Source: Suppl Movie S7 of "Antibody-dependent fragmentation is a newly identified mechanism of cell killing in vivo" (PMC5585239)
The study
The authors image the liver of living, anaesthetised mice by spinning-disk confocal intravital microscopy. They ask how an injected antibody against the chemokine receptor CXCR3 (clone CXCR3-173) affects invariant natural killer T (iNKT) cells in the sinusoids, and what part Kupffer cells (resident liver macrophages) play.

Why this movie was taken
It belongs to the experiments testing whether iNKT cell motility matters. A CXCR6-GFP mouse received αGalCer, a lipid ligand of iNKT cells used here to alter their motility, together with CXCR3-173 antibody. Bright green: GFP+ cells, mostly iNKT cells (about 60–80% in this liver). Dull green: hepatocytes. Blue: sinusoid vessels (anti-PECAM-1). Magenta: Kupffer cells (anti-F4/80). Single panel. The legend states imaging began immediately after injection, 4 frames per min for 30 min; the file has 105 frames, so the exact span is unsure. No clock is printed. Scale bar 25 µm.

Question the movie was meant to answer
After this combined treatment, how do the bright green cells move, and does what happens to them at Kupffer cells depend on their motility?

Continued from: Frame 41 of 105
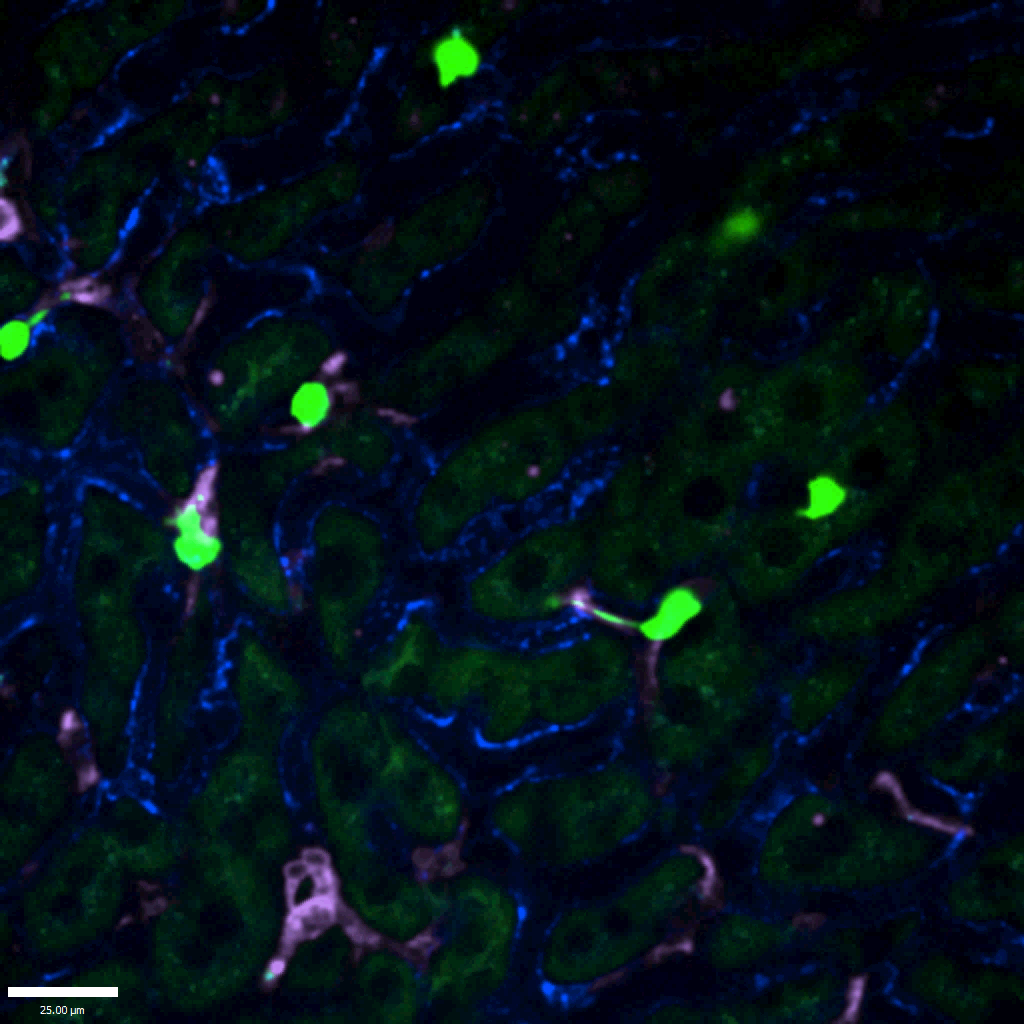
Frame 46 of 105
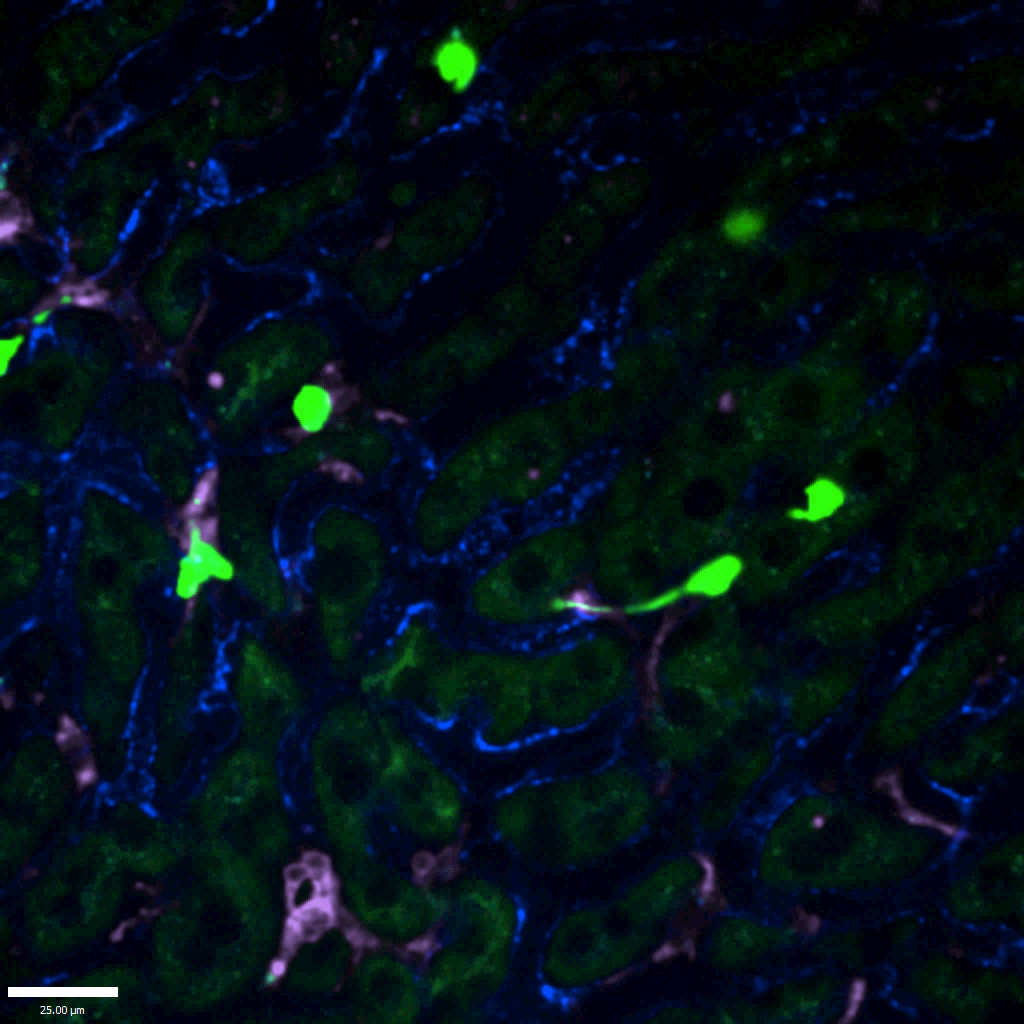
The irregular GFP+ cell has committed to its new branch and crawls on without reversing, its front gaining about 12 µm in roughly 75 s. Its tail still crosses the first F4/80+ patch, so the tether stretches by a further 8 µm or so. The strand first thins, then a thicker segment forms near the body and merges into a long taper, probably cytoplasm spilling back into the held rear. The anchor resists the pull but does not stop locomotion.

The tapered cell shifts its body about 6 µm away from its Kupffer cell, sending out a side lobe and then a lower one while a narrow top process remains in the F4/80 signal. The speck it shed stays behind, farther up the macrophage and no longer joined to it. This argues against the early wrapping I suggested: the macrophage holds tips, not the cell.

The recent arrival moves farther off and partly leaves the field. Gaps now separate the body, a short tail segment and the speck on the Kupffer cell, so its rear appears to be breaking into pieces, although thin links could run out of plane.

The rounded cell remains intact on its Kupffer cell. The spiky cell re-extends a projection but stays put, so arrest and motility coexist under the same treatment.

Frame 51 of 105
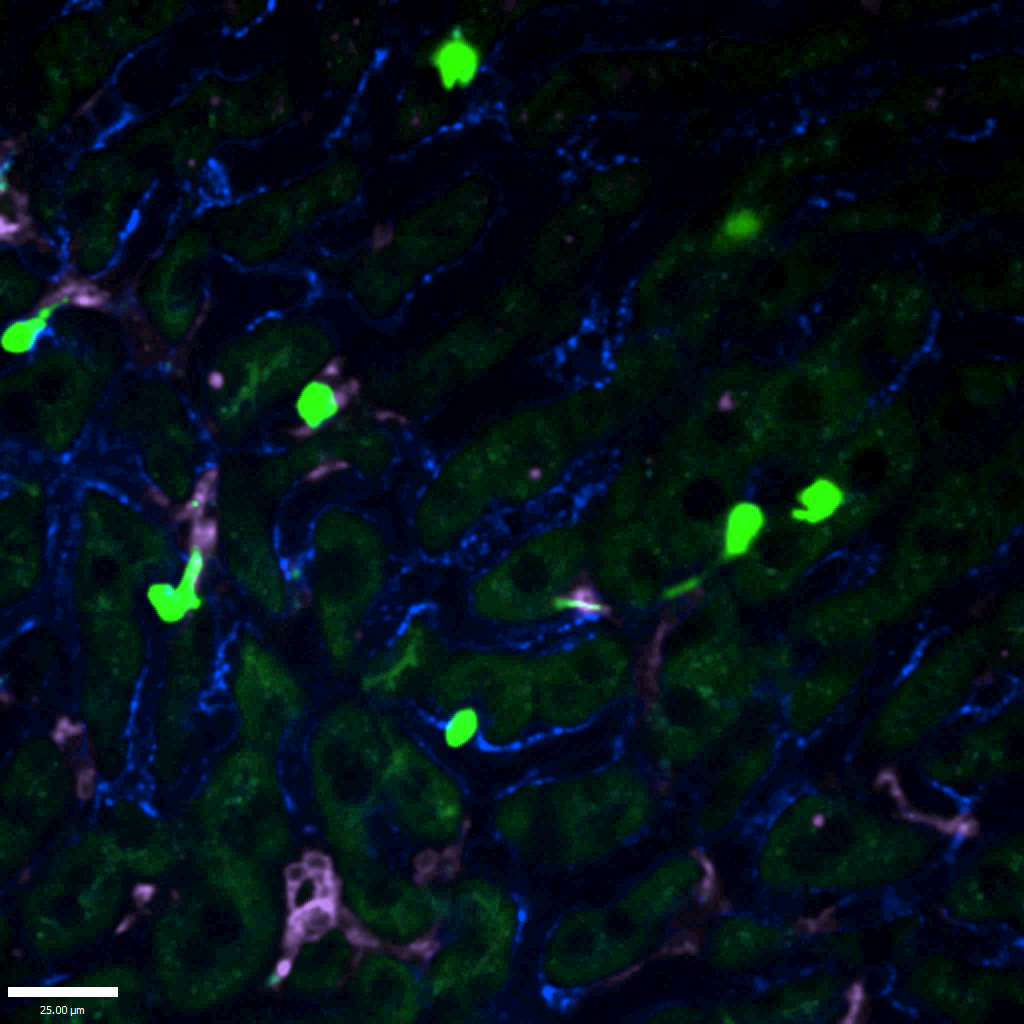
The irregular GFP+ cell appears to be tearing free by breaking its tether rather than releasing its anchor. Its body crawls about 12 µm farther in roughly 75 s while the strand thins, beads and opens gaps, the widest appearing about 12 min in. One segment shifts toward the body, but a stub stays on the first F4/80+ patch. Tension probably overcame the neck while adhesion held, leaving a cell fragment with the Kupffer cell; a connection too thin or out of plane to see remains possible. The stub's fate would show whether the macrophage takes it up.

The recent arrival reverses toward its Kupffer cell, and its body merges again with the tail segment it had been trailing. Either a hidden link persisted or the cell crawled back onto its own piece. The tapered cell's front travels about 10 µm away, forks and bends, while a narrow neck stays in F4/80 signal: motile, but still held, with its earlier speck left behind.

Two signals enter the plane. A new GFP+ cell emerges over about 45 s beside a PECAM-1+ wall, suggesting crawling rather than sudden capture from flow. Near another PECAM-1+ wall, close to where an earlier cell faded, a tiny GFP bead brightens gradually with no cell attached, so its origin is unseen. The rounded and spiky cells stay put and intact.

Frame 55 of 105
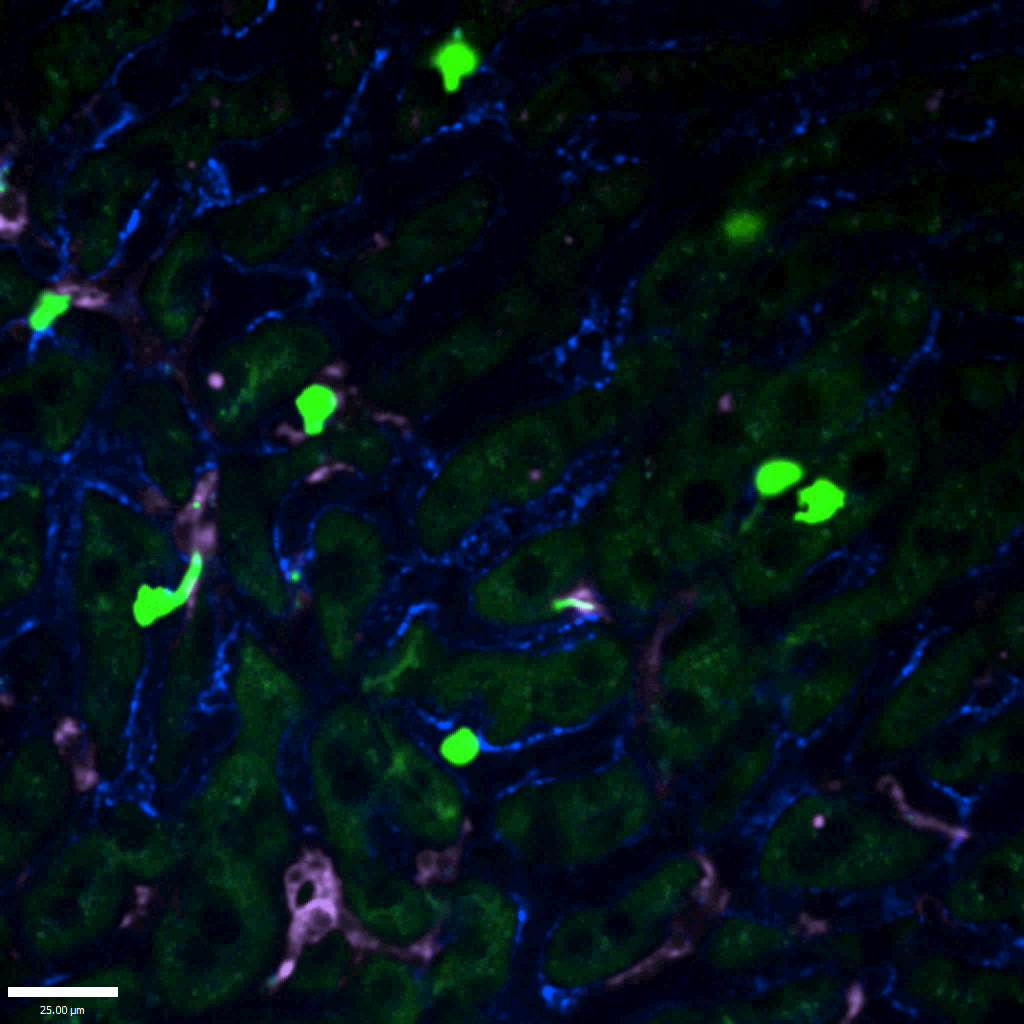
The irregular GFP+ cell is now probably free, and it regains a compact crawling shape by pulling in what is left of its tail. Over about a minute its body advances roughly 14 µm, within the usual patrolling range, while the tail's far end leaves the second F4/80+ process, beads and shortens to a faint wisp. The piece on the first F4/80+ patch stays bright and barely moves, which strengthens my reading that the neck broke while the anchor held. The Kupffer cell thus appears to hold a fragment rather than the cell, and uptake of that piece is not yet evident. The crawler comes up beside the stationary spiky cell without pausing.

The recent arrival does the opposite: its body moves about 7 µm back along its former path and compacts against its Kupffer cell, covering the segment and speck it had left there. Shedding can therefore be followed by renewed contact, and what looked like loss may be partly regained. The tapered cell still pulls away from a held neck, now longer and bent. The rounded cell pushes out a blunt lobe without leaving its Kupffer cell, so it is arrested but active. The cell beside the PECAM-1+ wall slides about 5 µm and rounds.

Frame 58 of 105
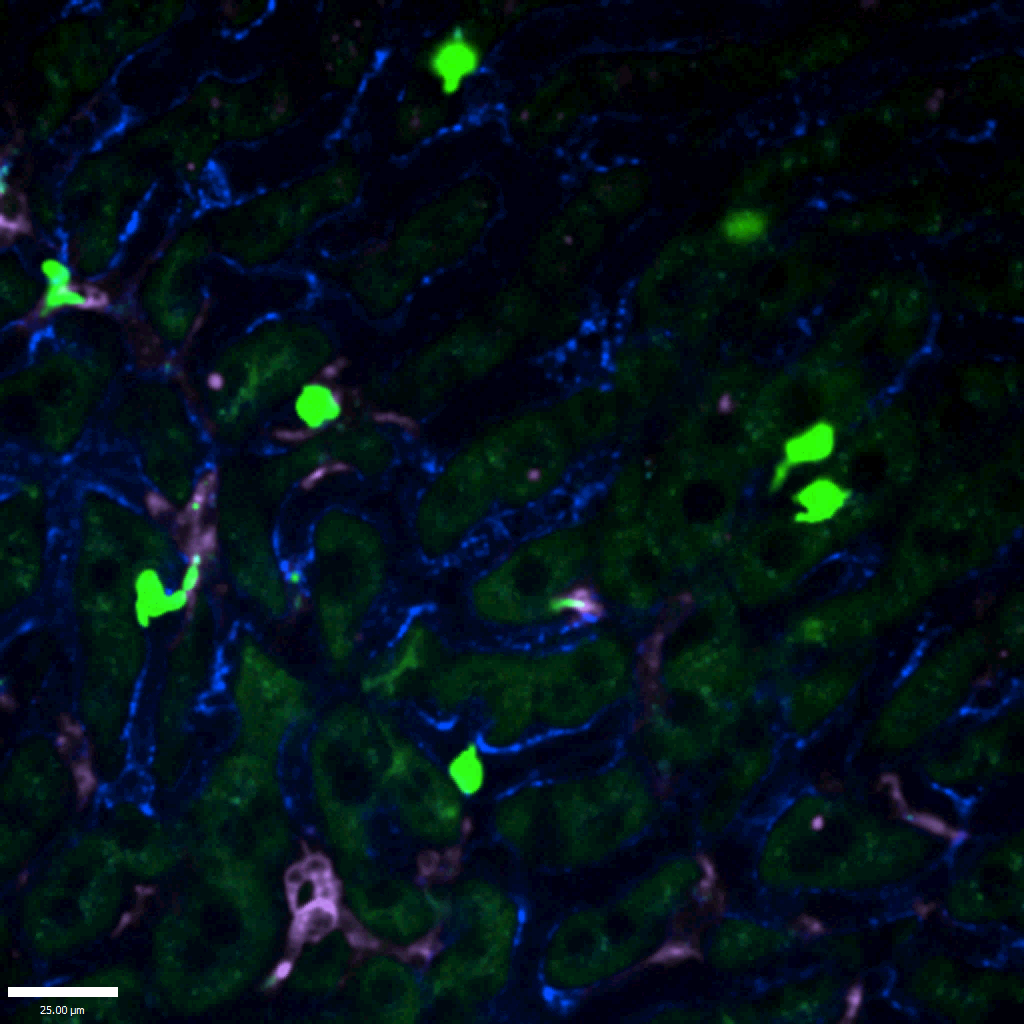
The irregular GFP+ cell now crawls like an ordinary patrolling lymphocyte, so losing its tethered rear has not disabled it. Its body advances about 11 µm in roughly 45 s, passing close to the stationary spiky cell without stopping, while the faint tail wisp becomes a short, thicker rear projection, probably a re-formed uropod. Its fragment stays bright on the first F4/80+ patch, with no clear sign of breakdown.

The recent arrival, just back at its Kupffer cell, does not settle: it slides about 6 µm across the F4/80+ process and pushes a new lobe out beyond it, so renewed contact has not arrested it. The tapered cell sends out opposing lobes while its held neck narrows into beads, suggesting that this link too is under strain. The cell by the PECAM-1+ wall moves about 6 µm toward F4/80+ processes, leaving a pointed rear. The rounded cell retracts its lobe and stays on its Kupffer cell, so that protrusion did not start an escape.

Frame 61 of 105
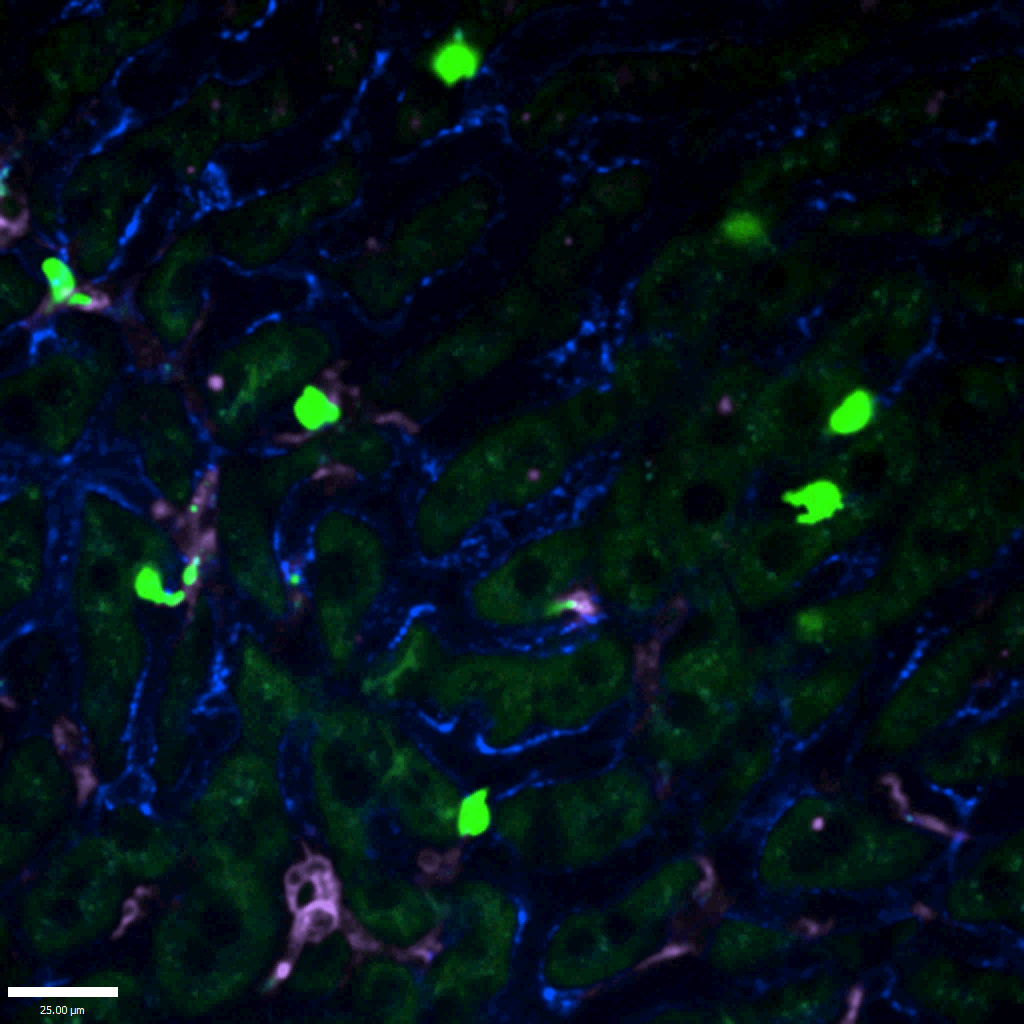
The tapered GFP+ cell may now be losing a second and larger piece, after the speck it left earlier. It withdraws its lower lobe and compacts into a hook, while its neck pinches until a gap separates it from a bright bead on the F4/80+ Kupffer cell. This resembles the irregular cell's break, though a link too thin or out of plane could remain.

The irregular cell keeps crawling, about 12 µm in roughly 45 s, and absorbs its rear projection into a smooth oval. My uropod reading now looks doubtful; this was more likely the last of the torn tail being retracted. Its fragment stays bright on the first F4/80+ patch.

The recent arrival again shifts its mass into the leading lobe, leaving a tapered rear on its Kupffer cell. The cell by the PECAM-1+ wall moves about 10 µm, pointed end trailing, and nears an F4/80+ process. The spiky cell extends two prongs without travelling; the rounded cell stays held and intact. So far, cells that pull against a held tip lose pieces rather than being engulfed whole.

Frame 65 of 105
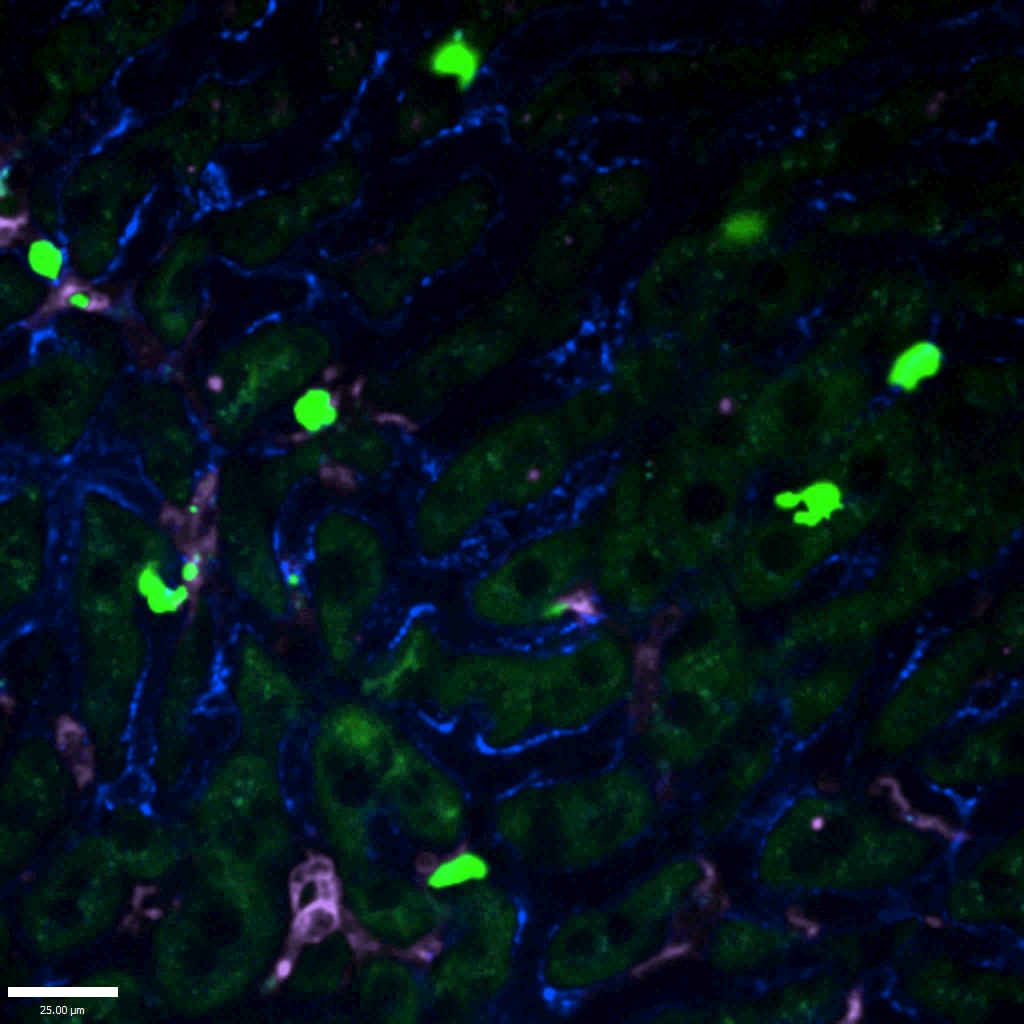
The recent GFP+ arrival leaves a larger piece on its Kupffer cell. Its body draws about 5 µm away and rounds up within a minute, while the narrow link vanishes and a compact bead stays in the F4/80 signal. Because this cell rejoined an earlier trailing piece, separation may not be final, but the repetition suggests that pulling against a firm anchor is what shears these cells. Uptake of the beads is not evident.

The irregular cell's fragment is changing: it shrinks, dims and slides about 4 µm off the brightest part of its F4/80+ patch. The macrophage could be drawing it along a process out of the plane, or it could be slipping along the sinusoid.

The irregular cell itself crawls about 18 µm, its fastest minute so far, consistent with no remaining drag. The tapered cell does not escape: it thickens the end nearest its bead, so the gap may still hide a link. The cell from the PECAM-1+ wall travels about 13 µm, rounds, then elongates sideways along an F4/80+ process, a fresh contact to test. The rounded cell stays held and intact, and the spiky cell only lengthens a prong.

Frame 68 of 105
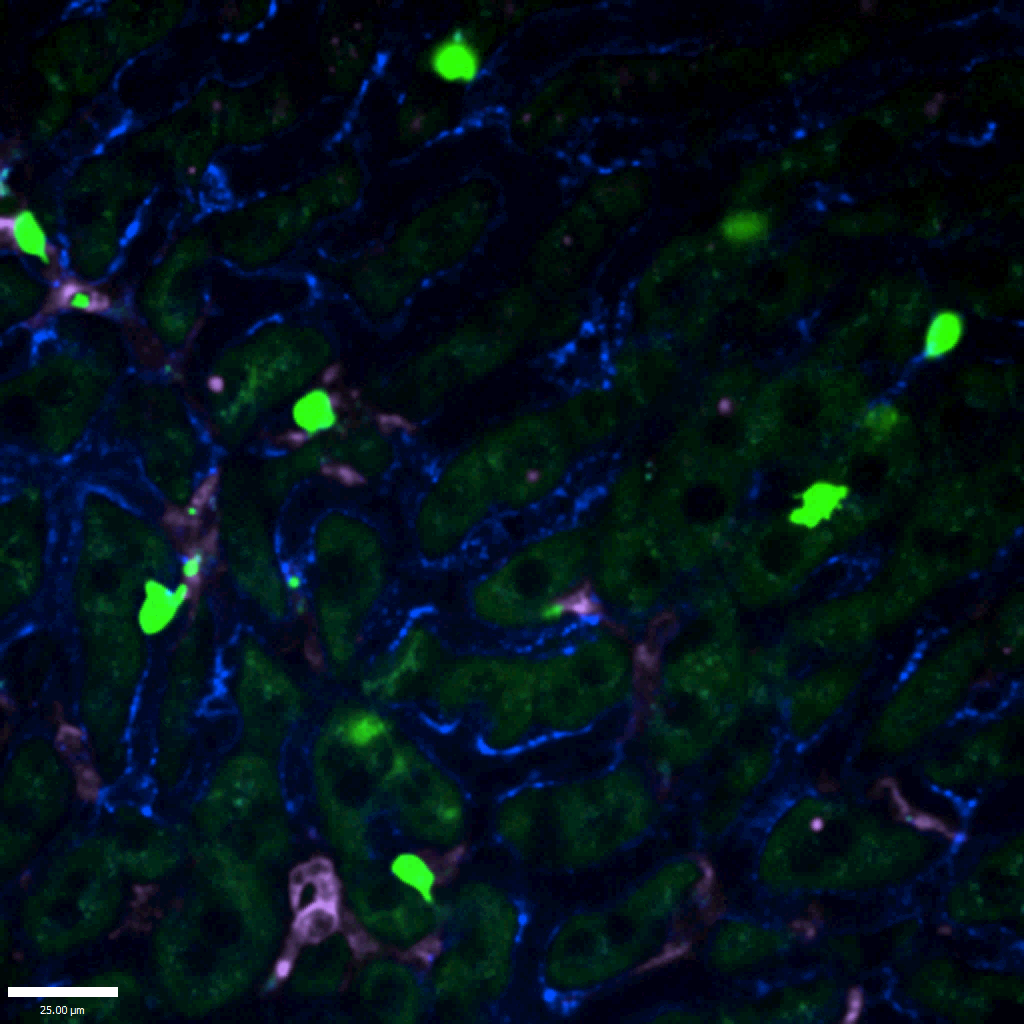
Contact with a Kupffer cell again fails to stop a crawling GFP+ cell. The cell from the PECAM-1+ wall lies along its F4/80+ process only briefly: it shortens, turns, then moves about 10 µm away in roughly 45 s, with a blunt front and narrow trailing end. It leaves no visible strand or bead, so this encounter apparently never formed the firm anchor seen elsewhere. Longer contact may be needed to build one, but that is a guess.

The recent arrival supports my reading that it tore free. It elongates and crawls about 6 µm onto other F4/80 signal, while its bead stays behind on the first Kupffer cell with no visible link. The tapered cell is less resolved: it withdraws its upper lobe and shifts mass away, yet one arm still points at its bead across a narrow gap.

The irregular cell crawls on, about 10 µm. Its fragment, now beside rather than on the bright F4/80+ patch, is visible but dimmer. The spiky cell pulls in its prongs without travelling; the rounded cell remains held and intact. Two faint GFP signals emerge, one behind the irregular cell and one across a hepatocyte plate from the cell that left its F4/80+ process, probably other cells nearing the plane.

